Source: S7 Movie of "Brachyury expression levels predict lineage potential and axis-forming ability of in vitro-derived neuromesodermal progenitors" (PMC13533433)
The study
The authors built a mouse embryonic stem cell line (STR-KI, from E14tg2a) that reports expression of two transcription factor genes, Sox2 and Tbxt (Brachyury), and use it to study progenitors that can form neural tissue or mesoderm. Gastruloids are aggregates of these cells, used as a model of body axis elongation.

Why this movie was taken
It is an example of one gastruloid treated with the NOTCH signalling inhibitor LY411575 (150 nM). Other movies show DMSO control and WNT inhibitor (IWP-2) gastruloids. The aggregate had a CHIR99021 pulse (WNT activation) at 48-72 h and was embedded in 10% Matrigel with inhibitor at 96 h. Magenta is Sox2-mCherry (whole cell); green is Tbxt-H2B-GFP (nuclear). Single panel, 20x objective, imaged every hour for 24 h after embedding; the file has 24 frames. No clock or scale bar is printed, and how the z-stack and display contrast were processed for the movie is not stated.

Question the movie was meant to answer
How do the gastruloid's shape and length, and the level and distribution of the two reporters, behave over time under NOTCH inhibition?

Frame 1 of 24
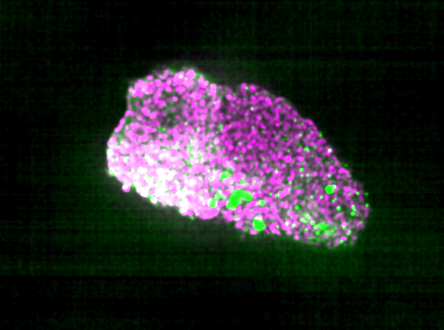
The gastruloid is a ball of mouse embryonic stem cells that models trunk elongation without an embryo. After a WNT pulse, such aggregates normally break symmetry, gather Tbxt-expressing cells at one pole and extend from it. Cells co-expressing Sox2 and Tbxt there include candidate neuromesodermal progenitors, which can turn neural by keeping Sox2 or mesodermal by passing through Tbxt and losing Sox2. LY411575 blocks gamma-secretase, so NOTCH receptors cannot release their intracellular domain to activate target genes. The experiment asks whether elongation and the balance of these two genes depend on that cell-to-cell signal.

At embedding, the inhibitor has had little time to act, so this is essentially the baseline. The aggregate has already lost spherical symmetry: it is ovoid, with a broad, lobed end and a tapered one. Sox2-mCherry is present in cells throughout but strongest along one flank of the broad end, where Tbxt-H2B-GFP overlaps it, probably marking a double-positive population, though display saturation could exaggerate the overlap. Toward the taper, Sox2 is weaker and Tbxt is confined to scattered nuclei. A few Tbxt-channel patches exceed nuclear size; they could be clustered Tbxt-high cells or autofluorescent dying cells. The broad end is the likelier posterior, but only later growth can test that.

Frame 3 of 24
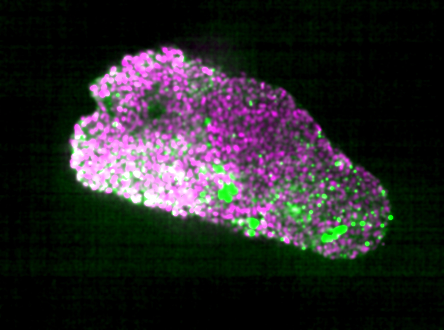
The gastruloid is lengthening early in NOTCH inhibition, mostly by advance of its broad end. The fluorescent tissue gains nearly a fifth in length in two hours, but that overstates growth: in the companion bright-field movie the whole silhouette gains only about 8%. At embedding the fluorescence shows less than the full body, so part of the apparent gain is probably tissue flattening into or entering the imaged layer. The enlarging outline therefore cannot tell convergent extension from other mechanisms. Because LY411575 must first deplete existing NOTCH activity and its targets, this early growth says little about whether elongation needs NOTCH.

The cleft between the lobes of the broad end deepens, and a cell-poor area with little Sox2 becomes clearer inside one lobe, perhaps a cavity or cells lying out of plane. Sox2-high cells still hold the same flank with overlapping Tbxt, though the overlap is less saturated and individual Tbxt nuclei stand out. The tapered end rounds out and keeps scattered Tbxt nuclei. Its oversized patches appear, disappear or change shape within an hour, favouring shifting clumps or debris over a stable Tbxt domain. Which end is posterior remains unsettled.

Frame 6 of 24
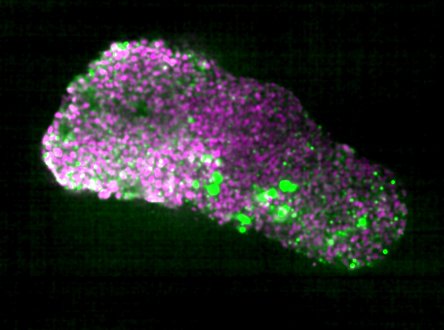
The gastruloid keeps lengthening under NOTCH inhibition, but more slowly: the fluorescent body gains about a tenth in three hours and the whole silhouette about 7%. Both ends advance. Tbxt-channel clumps near the middle serve as rough landmarks, and the tapered part stretches proportionally more, becoming a blunt finger behind a shallow waist. In bright field that waist is partly occupied by a translucent flap of tissue outside the fluorescent layer, so it is shallower than it looks. The broad end does not narrow, so local rearrangement or growth in the taper is a better guess than whole-body convergence.

Cells occupy the cleft and the lobes round into one margin, probably as cohesive tissue reduces its exposed surface or as tissue enters focus.

The Sox2-high flank loosens into a dimmer, more mixed population, while strong Sox2–Tbxt overlap persists along the outer edge of the broad end. Cell spreading, lower expression or display and focus could explain this; stable H2B-GFP can outlast Tbxt transcription. Some mid-body clumps persist while those at the tip break up, so not all are fleeting debris. Polarity remains unresolved.

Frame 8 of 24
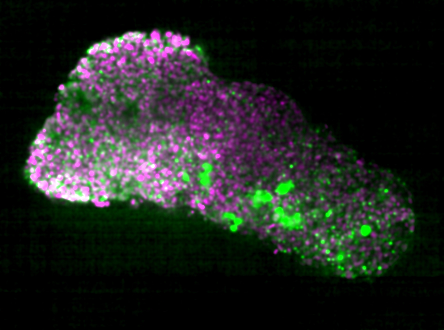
The gastruloid continues to lengthen under NOTCH inhibition, but slowly: its fluorescent body gains about 5% in two hours and its whole silhouette a little less. The broad end advances further than the taper, but the persistent Tbxt-channel clumps in the mid-body also move apart, so stretch is distributed along the body rather than confined to a growing tip. A notch stands out at the shoulder of the broad end. Bright field shows a translucent rounded lobe already beside it at embedding, so the bulge is partly older tissue coming into view. Along the taper's flank, the companion movie shows the first loose cells roughening the margin, probably crawling into the Matrigel.

The lobes have not stably merged: a shallow indentation returns between them, and cell-poor or dim patches persist just inside it.

Sox2-mCherry weakens in the interior of the Sox2-high flank and in the taper, yet cells at the broad end's outer corner retain strong Sox2–Tbxt overlap. This modestly favours that corner as a posterior progenitor zone. The taper's small Tbxt-bright nuclei stand out more because Sox2 around them falls while their Tbxt signal holds, so new Tbxt expression need not be invoked.

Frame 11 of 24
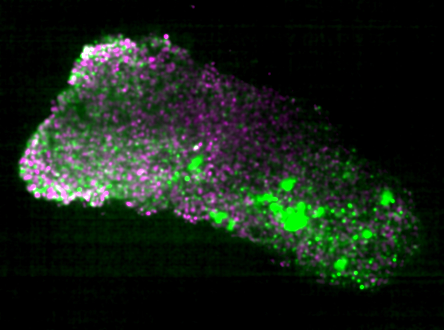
The gastruloid's ends have nearly stalled under NOTCH inhibition, advancing only about 3% in three hours, although mid-body Tbxt-channel clumps still separate by nearly a fifth. In the same three hours the DMSO example lengthens by about 14%, so the slowdown is not simply what every gastruloid does at this age, though this compares one of each.

The shoulder notch seems to fill and its lobe to shrink, but both remain in bright field: that tissue is losing signal or focus, not retracting. Along the flank of the taper, loose cells now form a rough fringe outside the body, so its blurred margin is partly cells leaving for the Matrigel, probably as migratory mesenchyme.

Sox2-mCherry falls across much of the interior, leaving more Tbxt-dominant nuclei in the formerly Sox2-high flank. Some cells may be moving toward mesoderm, but the broad-end interior also becomes much more opaque, so light loss in thick tissue contributes. Strong overlap now sits at both outer corners of the broad end, weakening the case for a single progenitor corner; the DMSO gastruloid also has two such bulges.

In the taper, one Tbxt-channel clump more than doubles in area, probably as neighbours join; it excludes Sox2, so dying, autofluorescent cells remain possible.

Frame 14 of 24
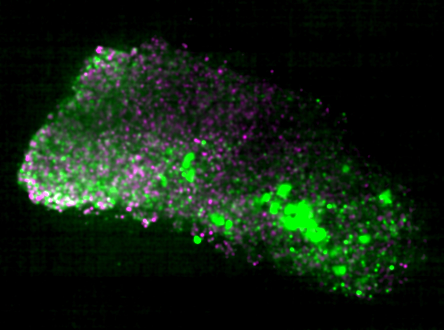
The gastruloid's compact body has essentially stopped extending under NOTCH inhibition: its ends barely move, and the mid-body Tbxt-channel clumps separate by only a few per cent more. Activity shifts to the margins. In bright field, spiky, protrusive cells extend from the taper and its flank into the Matrigel, while the broad end keeps a smooth edge. The DMSO gastruloid frays likewise at the end opposite its Sox2–Tbxt pole, so this fits a mesenchymal anterior and a cohesive posterior rather than a NOTCH-specific effect.

The waist becomes ragged as the translucent flap beside it shrinks into loose rounded cells. A round Tbxt-bright body appears at this margin and stays for at least an hour, perhaps a shed or dying cell.

The strong Sox2–Tbxt overlap in the lobe opposite the formerly Sox2-high flank persists until the last hour, then drops sharply. Its silhouette remains and stable H2B-GFP should not vanish that fast, so those cells probably left the focal plane rather than changed fate. The opposite corner keeps its overlap but loses about a quarter of its Sox2-mCherry while Tbxt-H2B-GFP holds; Sox2 loss, bleaching or light loss could each contribute. The main taper clump enlarges by joining a neighbouring patch.

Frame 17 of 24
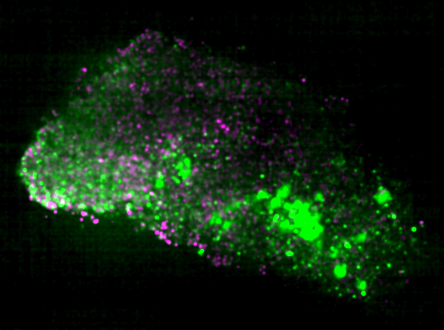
The gastruloid's compact body remains stalled in length under NOTCH inhibition for another three hours, while protrusive cells keep spreading from the taper into the Matrigel. The broad end seems to lose one outer corner, leaving a slanted flank and a rounded cap around the opposite corner. Its bright-field outline stays in place and diffuse Tbxt signal remains there, so the corner has tilted or left the fluorescent layer rather than retracted or changed fate.

Sox2–Tbxt overlap persists at the cap, strongest along its outer edge, so the stall is not explained by complete loss of double-positive cells, although stable H2B-GFP may report past Tbxt expression. Within the cap, however, Sox2-mCherry falls by about another quarter while Tbxt barely changes, so the balance there is already moving toward Tbxt.

Along the opposite flank, Sox2-bright cells line the filling waist, smoothing its contour, probably through rearrangement of the flap tissue beside it. The round Tbxt-bright body there lasts about two more hours, then shrinks to a remnant, consistent with a dying cell breaking up or with moving out of focus. Several mid-body clumps also dim or split into smaller pieces, while two beside the main taper clump join, so these are changing cell or debris aggregates rather than a fixed Tbxt domain.

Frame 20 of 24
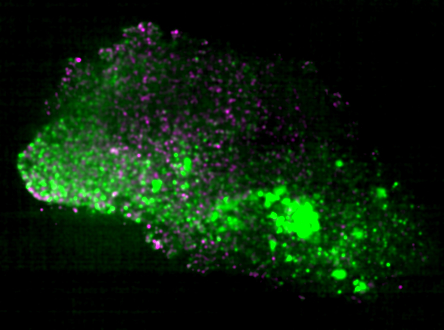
The gastruloid's compact body stays stalled in length under NOTCH inhibition, while its rounded cap continues, faster, to shift from Sox2 toward Tbxt. Over three hours Sox2-mCherry falls by about a third in the cap while Tbxt-H2B-GFP stays level, leaving the clearest Sox2-bright band along the outer edge. Even that edge loses about half its Sox2. Deeper in, where the cap meets the mid-body, Sox2 falls by only about a tenth, so uniform bleaching is a poor explanation. Some double-positive cells may be losing Sox2 on a mesodermal path, but a different cell layer entering focus could look similar, and stable H2B-GFP cannot prove ongoing Tbxt transcription. The DMSO gastruloid's extending tip keeps most of its Sox2 over these same hours, which makes the cap's loss notable, though this compares one example of each.

On the opposite lobe, loose Sox2-positive cells become distinct along the slanted flank and its peak bulges slightly outward, as expected if tilted tissue returns to focus. Rounded Sox2-bright cells just outside the cap vanish within two hours, having been shed, reabsorbed or moved out of focus. In the taper, Sox2 is now very low while Tbxt nuclei persist, the loose-cell fringe widens, and the main clump becomes more compact.

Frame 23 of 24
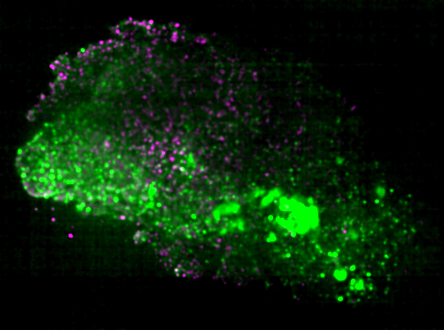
The gastruloid's compact body stays stalled in length under NOTCH inhibition, while its two reporter populations become more regionally distinct. In the rounded cap, the outer Sox2-bright band thins and dims as Tbxt nuclei stay bright, extending the shift toward Tbxt. Deeper in, where the cap meets the mid-body, Sox2-bright cells stand out more because their signal holds steady while Tbxt around them falls by about a fifth and Sox2 in the cap fades; Sox2-bright cells also increase along the slanted flank. This further weakens uniform bleaching as an explanation. Cells may be sorting or resolving toward different fates, but a changing focal plane remains possible, and Sox2 alone does not prove neural identity.

The slanted flank fills out toward the cap as Sox2-bright cells appear along it, within an outline that bright field shows was already occupied, so tissue is re-entering focus more than growing. A round Sox2-positive cell sits outside the cap for at least two hours, probably shed into the Matrigel. Protrusive cells keep widening the fringe around the taper. The main taper clump persists, while nearby patches keep changing shape.

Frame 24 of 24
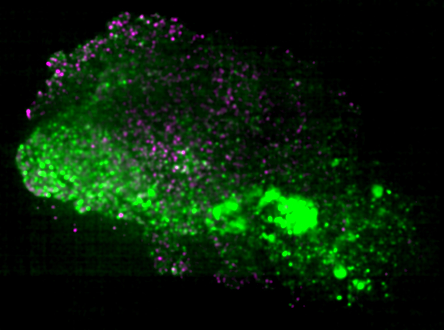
The gastruloid ends this 24-frame sequence still stalled in length under NOTCH inhibition, with both reporter populations present. Over the last hour the cap keeps its Tbxt-bright nuclei and only a thin, dim Sox2 edge. The Sox2-bright patch between cap and mid-body dims slightly and includes several double-positive cells, so the regions differ but the populations remain mixed rather than cleanly sorted.

The Tbxt-channel streak at the cap's base becomes a small group of rounded bodies, favouring a shifting cell or debris cluster. Loose cells at the waist thin out, by moving, shedding or leaving focus. The main taper clump persists, and bright field shows protrusive cells all around the taper while the cap stays smooth.

Overall, extension was early and then stopped. A compact, Tbxt-rich cap opposite a fraying, Sox2-poor taper makes the broad end the likely posterior, matching the DMSO example, whose compact Sox2–Tbxt pole extends while its other end frays. That control keeps lengthening to the end and keeps most Sox2 at its tip. NOTCH inhibition may therefore cause both the stall and the cap's Sox2 loss, but one gastruloid of each cannot establish it; replicates are needed.

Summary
A gastruloid models axis elongation: after a WNT pulse, stem cells become polarised and rearrange into an elongated body. Cells co-expressing Sox2 and Tbxt include candidate neuromesodermal progenitors. LY411575 blocks gamma-secretase, so NOTCH cannot release its intracellular domain to switch on targets.

At embedding (0 h, frame 1) this gastruloid was already ovoid, with Sox2–Tbxt overlap strongest on one flank of its broad end. The fluorescent body reached nearly 1.5 times its starting length by 10 h (frame 11), then stalled. The companion bright-field silhouette grew only about a quarter, so part of the fluorescent gain was tissue coming into the imaged layer. Afterwards the compact body's ends stayed nearly fixed, while protrusive cells spread from the taper into the Matrigel; the broad end's lost corner and refilled flank were largely focus changes. Sox2-mCherry fell through most of the tissue. In the cap of the broad end it declined from about frame 6 onward, leaving a Tbxt-rich cap with a thin Sox2 edge by 19–23 h (frames 20–24). Large Tbxt-channel clumps accumulated toward the taper.

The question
Under NOTCH inhibition this gastruloid elongated early (frames 1–8), then plateaued (frames 11–24) and broadened, becoming less slender. Sox2-mCherry fell steadily overall and became patchy. Tbxt-H2B-GFP dipped early, then held level, most coherent in the cap. From frame 11 to 24 the cap lost nearly 80% of its displayed Sox2 but only about a tenth of its Tbxt. Double-positive cells declined there but did not disappear.

The DMSO example differs: its silhouette lengthened by about a further quarter after frame 11, led by a Sox2–Tbxt tip that lost under a third of its Sox2. It too faded in Sox2 away from the tip, frayed at the opposite end and contained Tbxt-channel clumps, so those features are not specific to NOTCH inhibition. The movie answers the descriptive question partly: reporter levels are confounded by focus, thickness, bleaching, unknown contrast and stable H2B-GFP. One gastruloid per condition suggests, but cannot show, that NOTCH inhibition caused the stall or the Sox2 loss.

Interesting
1. The cap keeps a smooth edge while taper cells crawl into Matrigel (frames 8–24, clearest in bright field). The DMSO gastruloid does the same, so a cohesive posterior and a migratory, probably mesodermal anterior is likely; in other gastruloids posterior cell types form organised clusters while anterior ones are more disorganised (PMC13623378). Confidence is high for the behaviour and moderate for identity. Test with membrane labelling and E-cadherin, N-cadherin and mesoderm marker staining.

2. The main Tbxt-channel clump grows severalfold and persists away from the Tbxt-rich cap (frames 8–24), and it excludes Sox2. It could be dying, autofluorescent cells or a second Tbxt-high group. I favour dead cells, with low confidence. Test with cleaved caspase-3, TBXT antibody and reporter-free gastruloids.

3. The cap loses Sox2 but not Tbxt signal. The decline begins before the stall and continues after it, so the movie does not order the two. In human progenitors made under NOTCH inhibition, SOX2 rose and TBXT fell (PMC10911136), the opposite balance. Species, timing or persistent H2B-GFP could explain this; low confidence. Test with a destabilised Tbxt reporter, SOX2, TBXT and TBX6 staining, tracked cells and delayed or washed-out inhibitor.

